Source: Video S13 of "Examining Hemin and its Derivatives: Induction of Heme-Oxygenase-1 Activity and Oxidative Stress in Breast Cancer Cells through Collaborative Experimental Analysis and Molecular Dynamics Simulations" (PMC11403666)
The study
The authors treat cultured human MDA-MB-231 triple-negative breast cancer cells with hemin or one of two conjugates, hemin-tyrosine (H-Tyros) and hemin-styrene (H-Styr), and compare cell migration, heme oxygenase-1, apoptosis markers, mitochondrial function and reactive oxygen species (ROS). Docking and molecular dynamics simulations accompany the cell work.

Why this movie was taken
It is one of a set comparing intracellular ROS across compounds and doses, with untreated and unlabelled controls. Cells were loaded with 25 µM DCF-DA for 45 min, washed, then given serum-free, phenol red-free medium with H-Tyros, 2 µM going by file order (the text numbers the videos inconsistently, so the dose is less sure than the compound). Green is DCF fluorescence, the ROS readout; the grey cell image is probably transmitted light (not stated). Single field, IncuCyte S3 live imaging, one image per hour; printed clock 0 to 24 h. Printed field 0.75 x 0.75 mm; scale bar 400 µm.

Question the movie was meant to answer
Does green DCF fluorescence in the cells change over 24 h with this compound, and if so when and where?

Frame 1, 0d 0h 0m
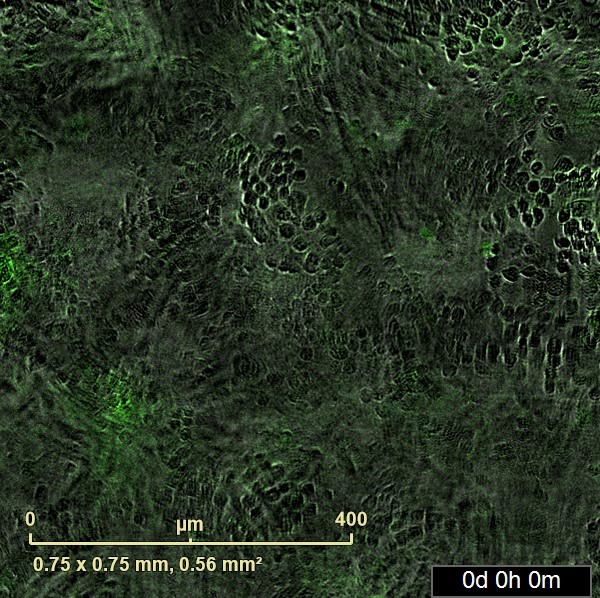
MDA-MB-231 breast cancer cells have been loaded with a redox-sensing dye and exposed to H-Tyros, a hemin-tyrosine conjugate. Inside a cell, esterases strip the acetates from DCF-DA, trapping a non-fluorescent form that becomes DCF when oxidants such as peroxidase products or iron-driven radicals attack it. Heme can push this both ways: its iron promotes oxidation, whereas heme oxygenase-1, which hemin is known to induce, breaks heme down to iron, carbon monoxide and biliverdin, whose product bilirubin is an antioxidant. The movie asks which effect, if either, shows over a day. The dye was loaded only once, and DCF leaks: in hepatocyte lines about half is lost within 20 min [PMC8147027]. Its signal is therefore not a live meter of ROS.

At time zero the cells show little DCF. A weak, hazy signal covers the field, with stronger patches in only a few places, chiefly at the left edge and lower left, and few match a single cell outline. These could be locally oxidised cells, but out-of-focus cells or uneven dye and background are as likely. A few clusters of round cells, each about 15 µm across, can be made out. Washing may have rounded some, but poor focus hides cell shape over most of the field, so this frame cannot say how much of the layer is attached and spread.

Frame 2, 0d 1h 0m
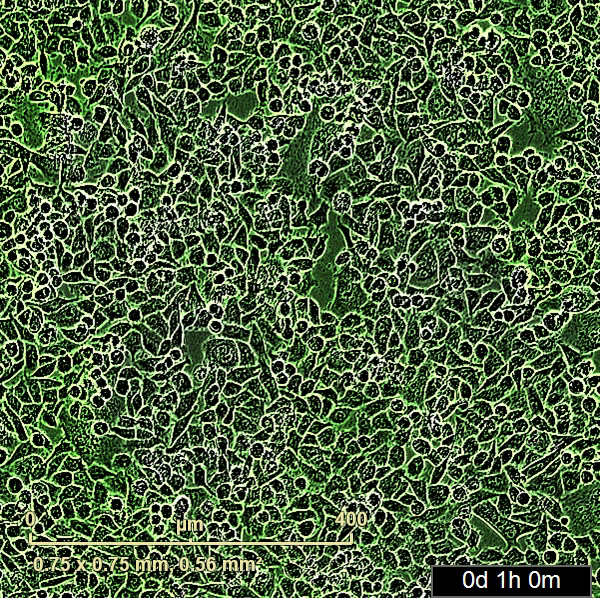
The MDA-MB-231 cells form a crowded, attached layer, with polygonal and spindle-shaped cells packed edge to edge around a few bare gaps. Cells can spread within an hour, but the sharp return of focus across the whole field is the likelier reason they look so different from time zero. Many round cells remain, singly and in clusters; they could be dividing, loosely attached or stressed, and one frame cannot separate these.

The DCF signal looks stronger and more widespread, but it does not yet show an oxidative burst. Companion wells make the same jump in their first hour, including two that are probably the untreated and unlabelled controls, so focus and display explain it better than H-Tyros does. The signal fills the cell-free gaps almost as strongly as the spaces around cells; some is probably dye that leaked out or was oxidised in the medium, plus background. It is somewhat stronger toward the margins, most at the upper and lower left, than at the centre, but as a broad haze rather than in particular cells.

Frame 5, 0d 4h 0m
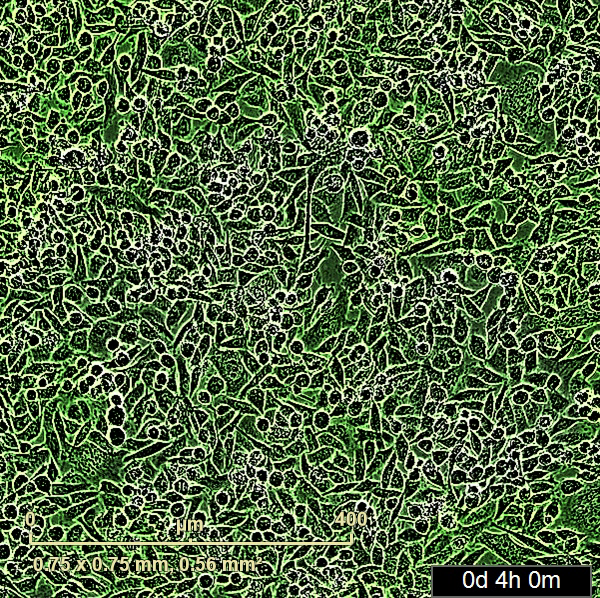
The MDA-MB-231 cells are spreading and moving into bare areas of the layer. Over three hours, the long central gap shrinks as spindle cells enter it, one sending a thin process roughly 100 µm along its side, and the smaller gap to its lower left closes. More cells look elongated than at 1 h, the usual mesenchymal shape of this line. Actin-driven protrusion and new adhesions probably power this, so H-Tyros has not visibly stopped the cells moving, though this field alone cannot say whether it slows them. Round cells persist, including a new short row at lower left; division, loose attachment and stress all remain possible.

DCF shows no clear rise in the cells. The signal stays diffuse, in gaps as well as around cells. It is still somewhat stronger along the left margin, and now also near the lower right corner; broad regional differences like these fit uneven background or dye better than a local ROS response.

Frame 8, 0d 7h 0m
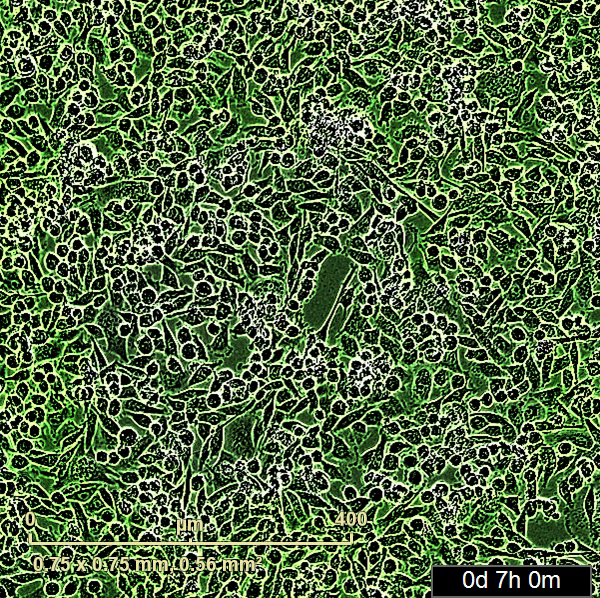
The MDA-MB-231 layer is now loosening in places as cells draw together and round up. The central gap, still narrow at 5 h, widens over the next two hours to roughly 90 by 40 µm, and another bare patch opens below and to its left. The closure at 4 h was therefore temporary. The long process beside the central gap lasts until 6 h and is no longer distinct at 7 h, while round cells become more numerous and gather in tighter clumps. Actomyosin contraction and weakened adhesion could produce this; serum withdrawal, crowding, mitosis or compound stress could each contribute. Many spindles remained spread, so the layer is not collapsing.

DCF dips slightly at 5 h, then strengthens along the left margin by 6 h, most at the lower left, and stays high there at 7 h, while the newly opened gaps are duller and more even. Some of that signal may therefore come from cells, but its spread between cells and one-sided pattern still leave uneven background possible. The newly rounded clusters do not brighten selectively, so rounding is not visibly tied to an oxidative burst.

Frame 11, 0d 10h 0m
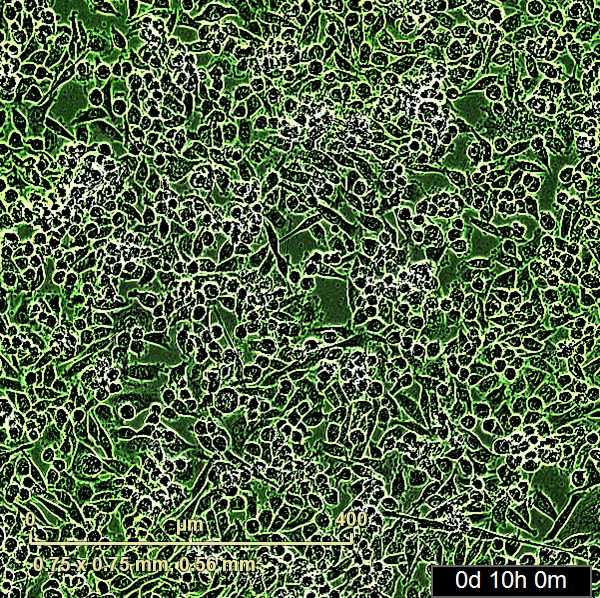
The MDA-MB-231 layer keeps reorganising, with cells pulling into heaps and leaving more bare patches between them. Near the left edge, two heaps still separate at 9 h join by 10 h into one ridge roughly 150 µm long, while a gap opens above them. Cells also uncover space at upper right by 8 h, then partly refill and divide it by 10 h. The central gap shortens to about 60 µm, and another opens just above it, bordered by spindle cells. Contraction and weakened adhesion remain likely, but migration is moving the gaps too, so this is not simple detachment. This line lacks classical cadherins such as E-cadherin [PMC2656544], so the heaps are probably loosely held, perhaps including dying cells.

DCF shows no sustained rise. The lower-left signal weakens after 7 h, while the left edge beside the ridge stays brighter. At 8–9 h the signal is strongest around the upper-right space and fills its bare plate too, then fades by 10 h, so cells cannot be its only source. Other heaps are not bright, so clumping alone does not explain these patches; uneven background, extracellular dye or local oxidation could.

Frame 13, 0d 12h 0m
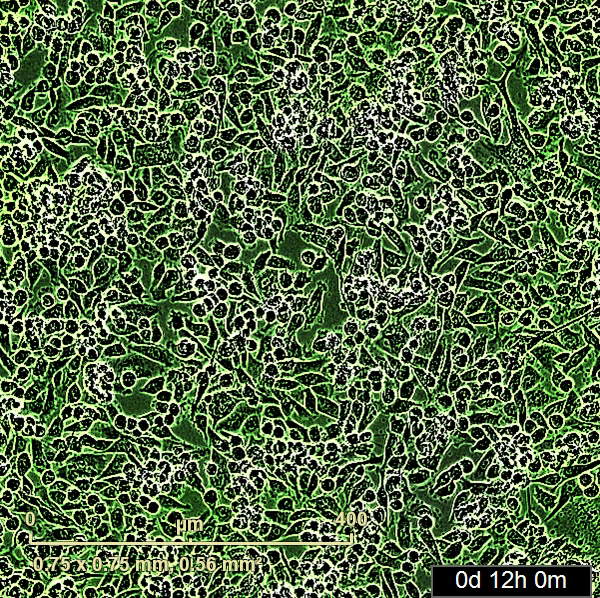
The MDA-MB-231 cells keep gathering into denser heaps while their neighbours crawl and spread, so the layer is rearranging rather than simply dying back. The ridge near the left edge thickens by 11 h and is a compact mound roughly 120 µm across by 12 h, crowded with small, round cells. Cells probably collect there by contraction and weak adhesion, and some may be dying, but rounding alone does not show apoptosis. Spindle cells cover most of the gap just above it over the same two hours. At upper right, a broad, granular, flattened cell draws out a forked process about 100 µm long, so protrusion and adhesion still work after 12 h without serum. The central gap lengthens at 11 h, then becomes irregular as cells encroach on it.

DCF still shows no sustained rise. Some signal persists at the left edge beside the mound, but the right margin is now at least as strong, and no heap there matches the mound. Heaps elsewhere look no brighter than their surroundings, so heaping is still not visibly tied to oxidation.

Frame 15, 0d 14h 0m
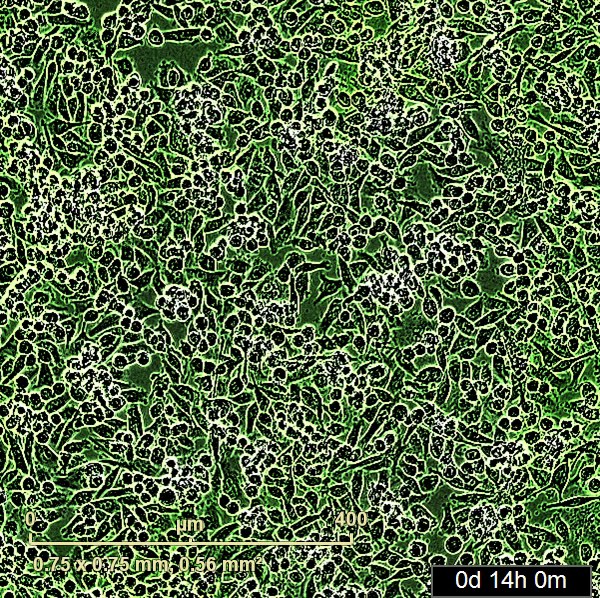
The MDA-MB-231 cells are drawing their loose clumps into rounder, tighter clusters while those still spread keep repositioning. Right of the central gap, a ragged row of cells shortens by 13 h and is a compact ball roughly 60 µm across by 14 h; another forms to the gap's left. Cell–cell adhesion and contraction probably pull them together, though weakened grip on the plate would also let cells round up. At upper left, a narrow gap at 13 h widens to about 100 µm as its bordering cells withdraw, while cells extend into the central gap. The forked process at upper right is thin and straight at 13 h and gone by 14 h, although its granular body appears to remain, so the cell probably retracted it.

DCF still shows no field-wide rise. The left-edge signal fades by 13 h, although the mound remains, while the right margin stays stronger and is the brightest region at 14 h; a smaller diffuse patch also appears right of centre near the top. This shift from one side to the other argues against a purely fixed background, but its blurred spread across many cells does not establish a local ROS response.

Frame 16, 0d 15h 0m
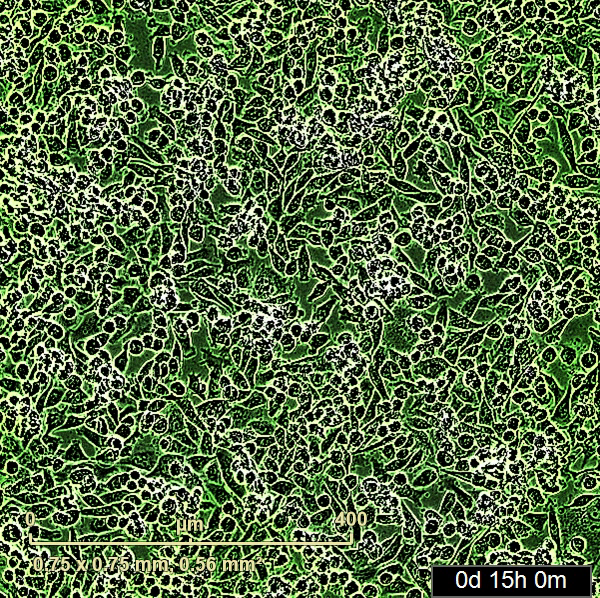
The MDA-MB-231 cells loosen some of the clusters they had just tightened, so this clumping is at least partly reversible. The left-edge mound stretches within an hour into a ragged diagonal band reaching the edge, and a round cluster right of the central gap loses its tidy outline as its cells separate. Cells that were irreversibly dying would be unlikely to disperse this way, so weak, shifting adhesion probably explains much of the clumping, though dead cells could still be among them. Elongated cells now lie side by side left of the central gap and a spindle sits within it, shrinking the bare space. Cells also narrow and split the upper-left gap, while others withdraw to open new space near the right edge.

DCF again shows no field-wide rise. The left edge regains some signal and the patch near the top fades, but signal also lies within the new bare space at right, where cells cannot be its only source. These hourly swings are too diffuse to read as local ROS changes.

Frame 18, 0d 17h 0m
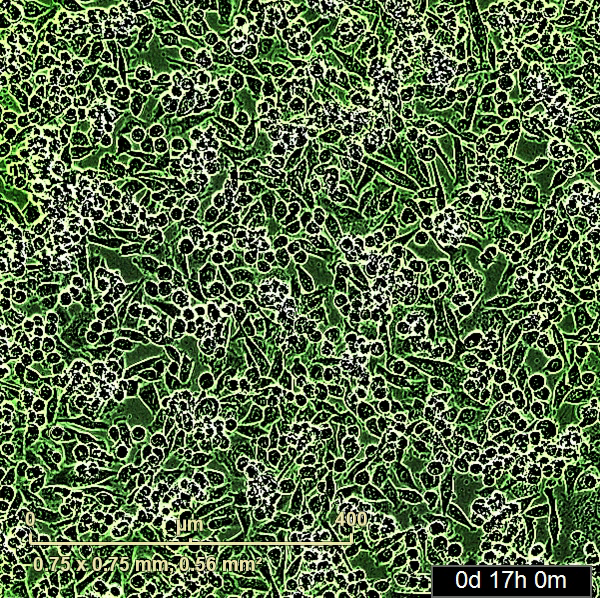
The MDA-MB-231 cells swing back toward clumping, so the loosening at 15 h was brief. The diagonal band near the left edge gathers by 16 h into denser heaps, which by 17 h form a more upright, ragged ridge. Beside it, a triangular gap that is small at 16 h widens to roughly 65 by 45 µm, probably because neighbouring cells contract or lose grip. Right of centre, loosely grouped cells draw into a ball about 50 µm across by 16 h and still hold it at 17 h. Round cells also stand out as rows and small groups, especially at lower right. Mitosis, weak adhesion and early death remain possible, but long spindles persist between the clusters, so many cells stay attached.

DCF again shows no field-wide rise. The right-edge signal fades by 16 h, while the left edge is strongest at 17 h. A newly bared space there is bright too, so the ridge cells cannot be the only source, and uneven background or extracellular dye remains likely.

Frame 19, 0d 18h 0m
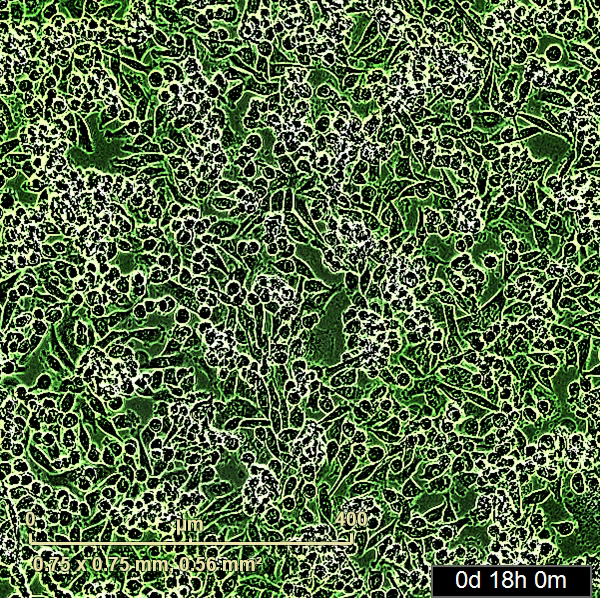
The MDA-MB-231 cells tighten their clumps further, uncovering more of the plate as they do. The ragged ridge near the left edge thickens within the hour into a broad mound roughly 100 µm across, while the narrow space at its upper right widens into a branched gap about 75 µm wide. The pointed ends of spindle cells border that gap; they could be advancing protrusions or tails left by retreating cells. The central gap also reopens, to roughly 45 by 85 µm, as cells on its right gather into a dense cluster. Contraction and cell–cell adhesion probably outcompete grip on the plate here, yet cells cover most of the triangular gap below the mound, so crawling continues.

DCF again shows no field-wide rise. The left-edge signal fades even as the mound grows, so it does not simply follow stacked cells or clumping. The new gaps are dull and even.

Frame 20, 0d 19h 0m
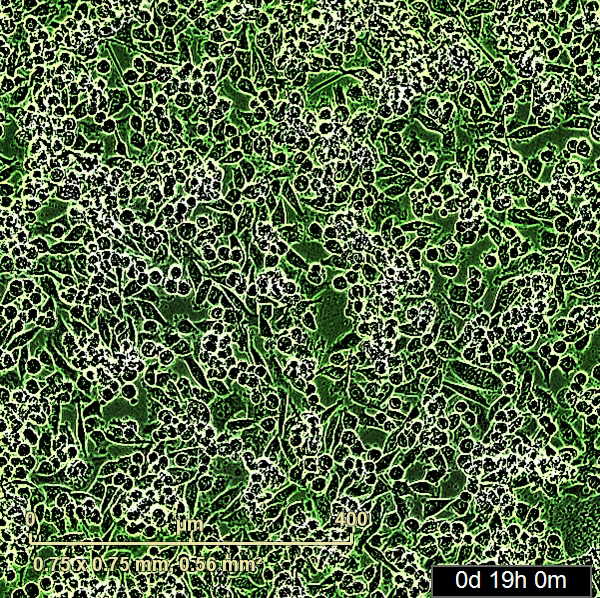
The MDA-MB-231 cells reverse part of the last hour's tightening, with the mound near the left edge spreading into a looser, branching band. Small rounded cells now cover most of the branched gap above it, while a smaller space opens at the mound's left flank. Below, a compact ball loses its round outline and becomes a ragged group, and cells right of the central gap form a more continuous upright band. Weak cell–cell contacts and changing grip on the plate probably allow this, although loosely attached cells could also be shifted passively. Spindles point into the narrowed central gap, consistent with crawling, but cells at lower right withdraw around a newly exposed space roughly 60 µm wide.

DCF still shows no field-wide rise. Neither the dispersing mound nor the clusters that remain brighten selectively, so loosening, like clumping, is not visibly tied to oxidation.

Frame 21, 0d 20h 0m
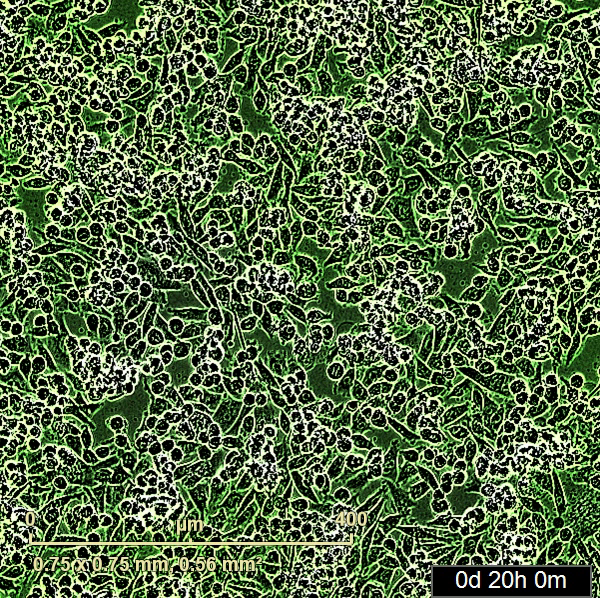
The MDA-MB-231 cells keep crawling and spreading around their clumps, filling some gaps while opening others. Left of the central gap, spindle cells now line up in a diagonal, end-to-end chain roughly 150 µm long, while a thin, granular cell lies flattened beside the small gap there. Such alignment probably reflects cells following neighbours' edges as they polarise, so adhesion and protrusion seem to persist at 20 h. Cells also narrow the central gap and crowd into the lower-right space opened an hour ago.

The opposite happens near the left edge, where cells withdraw from a space now about 40 by 70 µm, and below the compact lower-left heap, where bare plate widens. Contraction into that heap could expose it, though neighbours moving away would do the same.

DCF shows no field-wide rise, and neither the elongated cells nor the heaps brighten selectively. Neither cell state is visibly tied to oxidation.

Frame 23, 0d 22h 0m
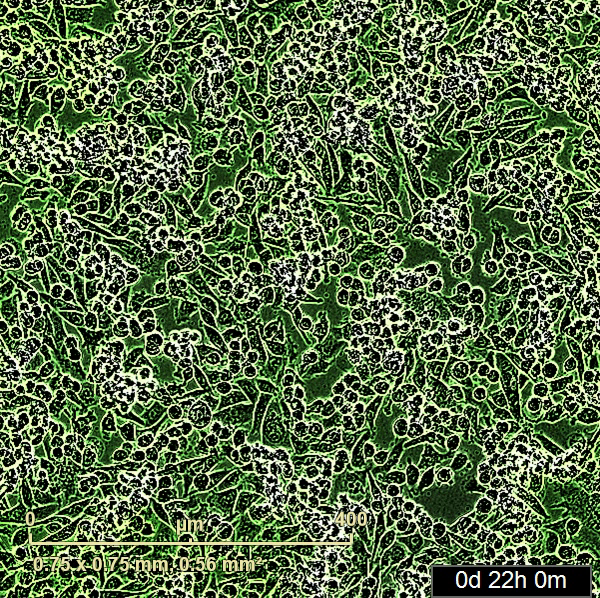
The MDA-MB-231 cells gather into longer heaps while others keep crawling, so the layer opens and closes at once. At upper left, scattered clumps line up as a diagonal band by 21 h and become a dense ridge roughly 230 µm long by 22 h, with bare plate exposed above it. At lower right, cells withdraw quickly around a space that is about 90 µm across by 21 h; a few spindle and round cells lie in its upper part by 22 h, perhaps the start of refilling. Below the lower-left heap, cells cover most of the bare plate. The end-to-end spindle chain is gone by 21 h, so that alignment was brief. Contraction and weak, shifting adhesion still explain this best, though dying cells could be caught in the heaps.

DCF again shows no field-wide rise. The upper-left area looks somewhat stronger at 21 h, but diffusely and without clear cell outlines, and the new ridge does not stand out selectively at 22 h.

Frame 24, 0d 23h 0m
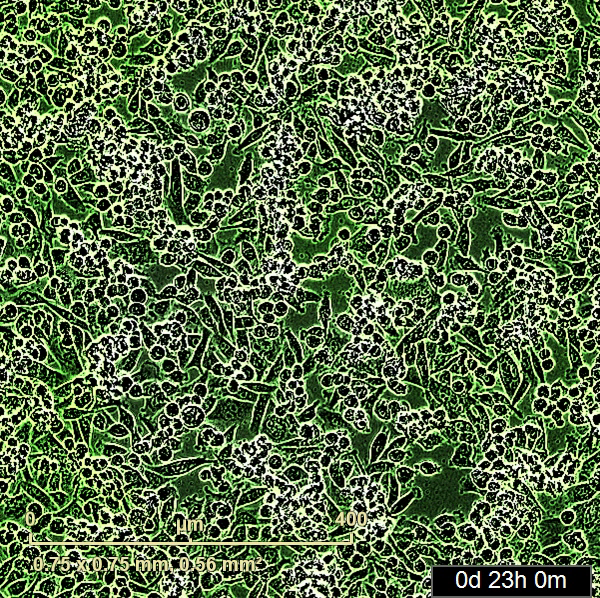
The MDA-MB-231 cells break up the ridge they built an hour ago and gather into new lines. The upper-left ridge bends and splits into a looser diagonal band that reaches the cluster below it, while cells cover the bare strip above. A spindle about 75 µm long now lies beside the band, so some cells there still hold a polarised, spread shape. Left of the central gap, separate heaps become a nearly continuous upright band roughly 190 µm long, and bare plate opens along its right side. Such rapid remodelling again suggests contraction and weak adhesion, with loose cells perhaps shifted passively. The space at lower right still holds few cells, so any refilling has stalled.

DCF strengthens along the whole left margin, most at the lower left, spread across many cells and the spaces between them, but there is no field-wide rise. The new upright band does not brighten selectively. Local oxidation is possible, but earlier swings along this side make uneven background or dye at least as likely.

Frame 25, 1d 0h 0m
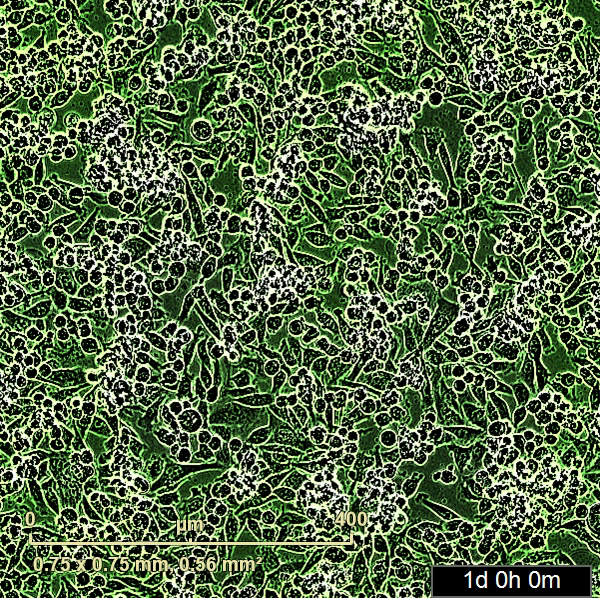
The MDA-MB-231 cells again trade one set of heaps for another, ending the day still mobile. The loose upper-left band contracts into a dense mound roughly 170 µm long, baring plate along its left flank, while the upright band left of the central gap breaks into separate heaps, the lowest now a compact mound about 80 µm wide. Cells spread over most of the central gap and the bare strip beside that band. At upper right, cells withdraw around a new space about 70 µm across, where a slender spindle still lies extended. Contraction against weak grip remains the likeliest cause, and adhesion and polarity persist in many cells at 24 h.

DCF fades along the left margin, so last hour's rise there was not sustained, and the new mounds do not brighten selectively. Over the day this field varies by only about a tenth from its 1 h level and ends where it began, so it shows no convincing, lasting cellular ROS rise with H-Tyros. A large rise should have been visible: a companion well given 8 µM H-Styr nearly doubles over the same period. Dye leakage and background could still hide a modest change or an antioxidant effect.

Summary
MDA-MB-231 cells move by extending actin-driven protrusions and gripping the plate, while actomyosin contraction pulls them back. Here, that balance probably kept the layer in constant rearrangement. Focus was poor at 0 h, but by 1 h a crowded, attached layer of polygonal, spindle and round cells was clear. Spindle cells moved into gaps by 4 h, then cells drew together and reopened space by 7 h. From 10 h, cells repeatedly built and dispersed heaps: those near the left edge formed a ridge at 10 h, a mound at 12 h, a loose band at 15 h and a mound again at 18 h. Beneath this turnover, heaps of round cells became larger and more numerous between 10 and 24 h, so clumping was locally reversible but increased overall. Many spindles remained at 24 h, showing that adhesion and polarity persisted. DCF, formed when trapped dye is oxidised, did not visibly follow these shape changes.

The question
The movie answers this largely in the negative: DCF shows no convincing, sustained cellular rise over 24 h with H-Tyros. After 1 h the field signal varies by only about a tenth and ends at its starting level. The jump between 0 and 1 h comes with a large change in focus and occurs in all five companion wells checked, so it is not an oxidative burst. A real rise can show in this assay: the 8 µM H-Styr well nearly doubles from 1 to 24 h, and two wells that by file order received hemin gain about two-thirds to three-quarters. Two probable controls, also identified only by file order, stay nearly flat like this well, at a somewhat lower level. If all were displayed alike, much of the signal here is background; bare gaps carry almost as much as the areas beside them.

Local changes are transient and shift around the margins: the left side at 6–7, 10, 17 and 23 h, the upper right at 8–9 h and the right edge at 12–15 h. They span many cells and sometimes bare plate, so they cannot be assigned to particular cells. Floating, out-of-focus labelled cells are one possible source, which is a guess. Pale cell borders could mask DCF inside heaps, which look dull even in wells whose signal rises. Single dye loading and leakage could hide modest changes; DCF efflux is rapid in hepatocyte lines [PMC8147027]. Unscaled fluorescence from confirmed controls would be needed to judge suppression of ROS.

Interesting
First, heaps of round cells grow in a line that lacks classical cadherins [PMC2656544]. Heaps also form in companion wells, including H-Styr and one probable control, but hardly in the sparsest well, another probable control. Clumping is therefore probably not specific to H-Tyros; crowding and serum withdrawal are likelier causes, though early death remains possible. I am confident of the clumping but less so of its cause. Confirmed untreated wells at matched density, with integrin staining and a myosin inhibitor, would help, as would annexin V and a membrane-impermeant DNA dye.

Second, heaps disperse and rebuild within hours, so many of their cells are probably alive and only loosely held. I am moderately sure, because hourly frames cannot separate crawling from passive drift. Sparse nuclear labelling and imaging every few minutes would track individuals.

Third, a few broad, flattened, granular cells lie among the others, as at upper right by 1 h and lower right at 20 h. Similar cells appear in companion wells, so H-Tyros probably did not create them. They could be polyploid, senescent or rich in vesicles, which is a guess. DNA-content, senescence-associated β-galactosidase and lysosome staining would separate these.

